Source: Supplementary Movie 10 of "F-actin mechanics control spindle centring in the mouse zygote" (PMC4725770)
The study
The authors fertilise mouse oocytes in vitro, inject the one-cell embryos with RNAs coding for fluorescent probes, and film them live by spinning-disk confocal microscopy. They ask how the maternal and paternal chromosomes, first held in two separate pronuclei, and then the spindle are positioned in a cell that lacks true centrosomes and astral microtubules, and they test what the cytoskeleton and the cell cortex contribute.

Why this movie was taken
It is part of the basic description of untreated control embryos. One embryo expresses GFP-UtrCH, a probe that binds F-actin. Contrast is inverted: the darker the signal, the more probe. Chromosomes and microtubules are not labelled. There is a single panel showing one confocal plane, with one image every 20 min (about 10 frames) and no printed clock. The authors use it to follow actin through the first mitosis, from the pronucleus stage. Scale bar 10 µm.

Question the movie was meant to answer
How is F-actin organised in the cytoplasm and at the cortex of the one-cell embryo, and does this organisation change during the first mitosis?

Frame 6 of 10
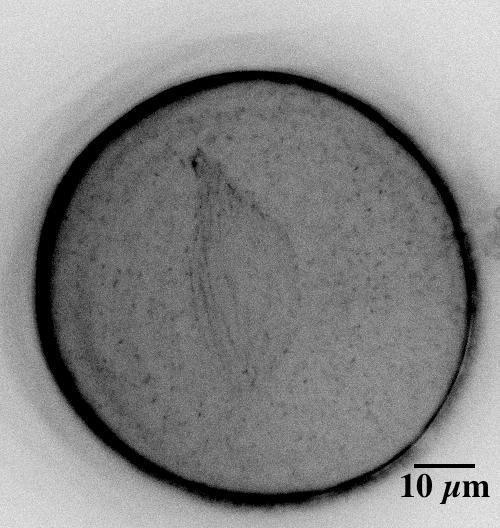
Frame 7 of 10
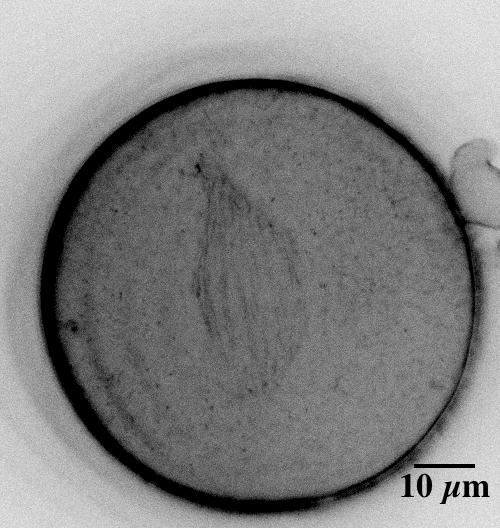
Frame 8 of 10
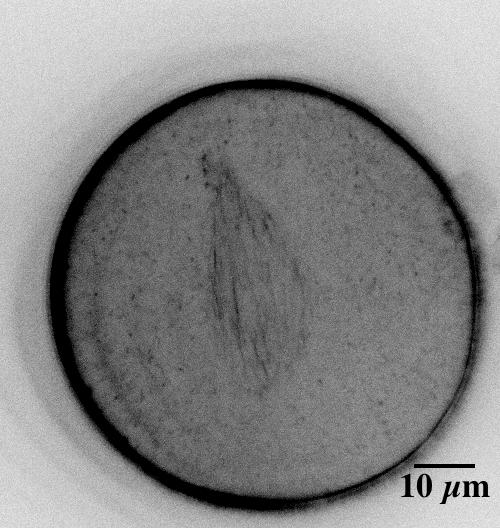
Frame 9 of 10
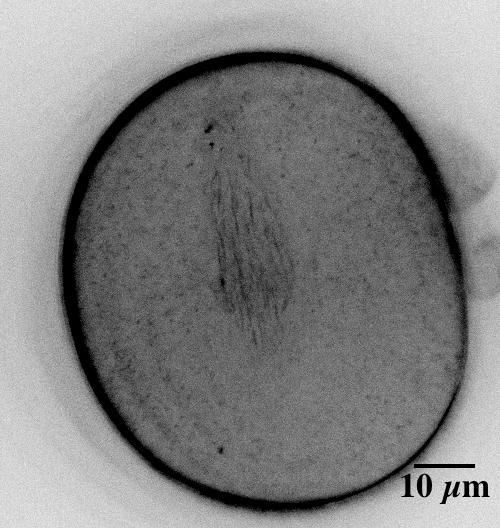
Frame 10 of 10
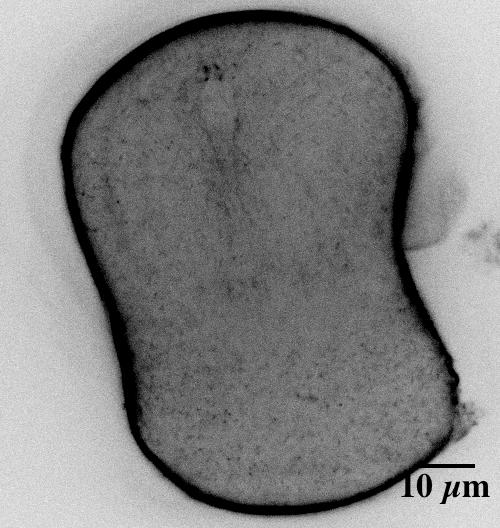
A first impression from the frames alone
Spindle actin changes from a pole-converging array to a parallel equatorial bundle at probable anaphase, then mostly disperses. Seen: the filaments converge over about 38 µm at frame 8. At frame 9 they run nearly parallel over about 30 µm, with the strongest signal near the cell equator, just as the cell elongates. By frame 10 most are gone, apart from faint strands toward one pole and a weak residue near the furrow level. Inference: actin may move to, or survive in, the region between separating chromosomes, or be released near the poles first. An anaphase role in bundling the midzone or signalling to the furrow is possible but untested. Spindle tilt could shorten the array.

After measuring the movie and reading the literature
Spindle actin strongest mid-cell as division begins
In the only embryo filmed (1 of 1), the actin fibres around the spindle become strongest at the middle of the cell one frame, about 20 minutes, before the cell is clearly indented, and then mostly fade, but a single optical slice cannot tell a real change from the spindle tilting or the slice moving.

At the first division of the mouse embryo a spindle-shaped actin array appears in metaphase. The first reader saw it turn into a parallel equatorial bundle as division began. The evidence is one embryo of one, in one plane, without chromosomes. The tests that would settle the cause (chromosomes, 3D stacks, more embryos) cannot be run, and two tests that could be run went against parts of the claim.

First, the change of geometry is not supported. Upper-half filaments converge by 1.93 degrees per µm at both frames 8 and 9, and equatorial filaments were already parallel at frame 8. The measure detects the stronger convergence of frame 6. Second, the equatorial cross-section goes steadily from hollow to filled over frames 6 to 9 (centre/edge 0.12, 0.37, 0.58, 0.92). That fits real filling, but also a slice drifting towards the wall of a hollow cage.

What stands is the equatorial peak. The brightest level of the array moves from 11.7 µm above the cell centre at frame 8 to within 1 µm of it at frame 9, and the equatorial signal about doubles (10.8 to 20.7 display units; off-array control -3.4±5.1). At frame 10 it is 3.0, with strands left only in the upper half. End losses are small, so the event is a gain in the middle. The rise had begun by frame 7.

A real gain around anaphase onset is favoured by upper-end puncta that stay in focus while moving outwards. Tilt is favoured by the lopsided array, the lost lower end and shifts of the cell. I rate these about equal. Frame 9 is hardly elongated (aspect ratio 1.04), so calling it anaphase is inference; in the chromosome movie that step falls inside one 30 min gap. No other movie follows actin through mitosis. Midzone bundling, furrow signalling and release at the poles are untested.

The paper describes the metaphase cage and prints frame 10 as 'Anaphase' in Fig. 3c, but not frame 9. Fig. 6 and Supp. Figs 1-3 give metaphase or earlier values; cage length of about 41 µm matches frame 8. The nearest paper opened reports actin crossing the midzone in human oocyte anaphase I, in one fixed oocyte. A recent mouse-embryo study of a metaphase actin shell is known to me only through a commentary. What would be new is the stage, mouse first mitosis, and the live order of peak then loss. It is a modest lead, decided by filming actin and chromosomes together in 3D every 1-2 minutes.

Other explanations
1. Section effect: the spindle tilts, or the plane moves from the middle of a hollow cage to a grazing cut of its wall. About 45%, equal to the preferred reading. For: the test I added shows the equatorial cross-section going from hollow (0.12) to filled (0.92) over frames 6-9; the frame 9 array is short and lopsided; the lower end is lost; frame 10 shows only the upper half; the cell shifts between frames. Against: upper puncta stay in focus and upper convergence does not change. A narrowing cage whose walls merge would also look filled.
2. Progressive metaphase build-up with no anaphase-specific event. About 30%, overlapping with the others. For: steady rise at the equator. Against: the peak relocates and the lower end falls in one step.
3. Release at the ends first. About 15%: end losses are small, and the lower end is confounded by tilt.
4. Actin bundling the midzone or signalling to the furrow. Below 10% on this evidence: untested, no midzone marker, no perturbation at anaphase onset, and no more parallel at frame 9 than at frame 8.
5. Display or bleaching artefact. Below 5%: signals are local contrasts within a frame and bleaching would not raise the equator.

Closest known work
Nearest: PMC6789129 (opened at matching passages): human oocytes, fixed. In anaphase I 'prominent filamentous actin structures filled the space between the separated chromosome sets and crossed the midzone area', with midzone actin also stressed for telophase I. Same: actin in the spindle middle as chromosomes separate. Differs: meiosis, human, fixed, chromosomes stained, n=1 oocyte at anaphase I. Left as new: only the stage and species (mouse first mitosis) and a live sequence of equatorial peak then loss, in one embryo and without chromosomes.
PMC10807755 (opened): Drosophila oocyte spindle actin persists with the spindle in anaphase I. Differs in organism and meiosis.
PMC12719554 (commentary, opened) on Hernandez et al. 2025 (original PMC13153987 could not be opened): an Arp2/3-dependent metaphase actin shell restrains spindle length in preimplantation mouse embryos; the commentary asks whether it works in one-cell embryos. The original might contain anaphase images; not checked.
PMC9858517 (opened): actin holds chromatids together in mouse eggs; cites Mogessie & Schuh 2017, which I did not read.
PMC6168559 (opened): cytoplasmic F-actin rises around anaphase onset in mouse oocytes; bulk cytoplasm, meiosis.

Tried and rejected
Converging-to-parallel switch: rejected, equal slopes at frames 8 and 9 in the upper half. Strong depletion at the ends: rejected. Hollow-versus-filled test of the section rival: run, and it came out in favour of the rival without excluding real filling. A lone dot near the bottom at frame 9 as the lower pole: too speculative. Frame 10 residue at the furrow: the waist minimum was shallow and at y about 332, away from the patch at about 290, so not established. Oval gap at frame 10 as excluded chromatin: 150 against flanks of 159 and 150, so not backed by intensity. Axial ridge profiles are noisy; their printout was cut off within frame 9, so the rest was read from the plot.

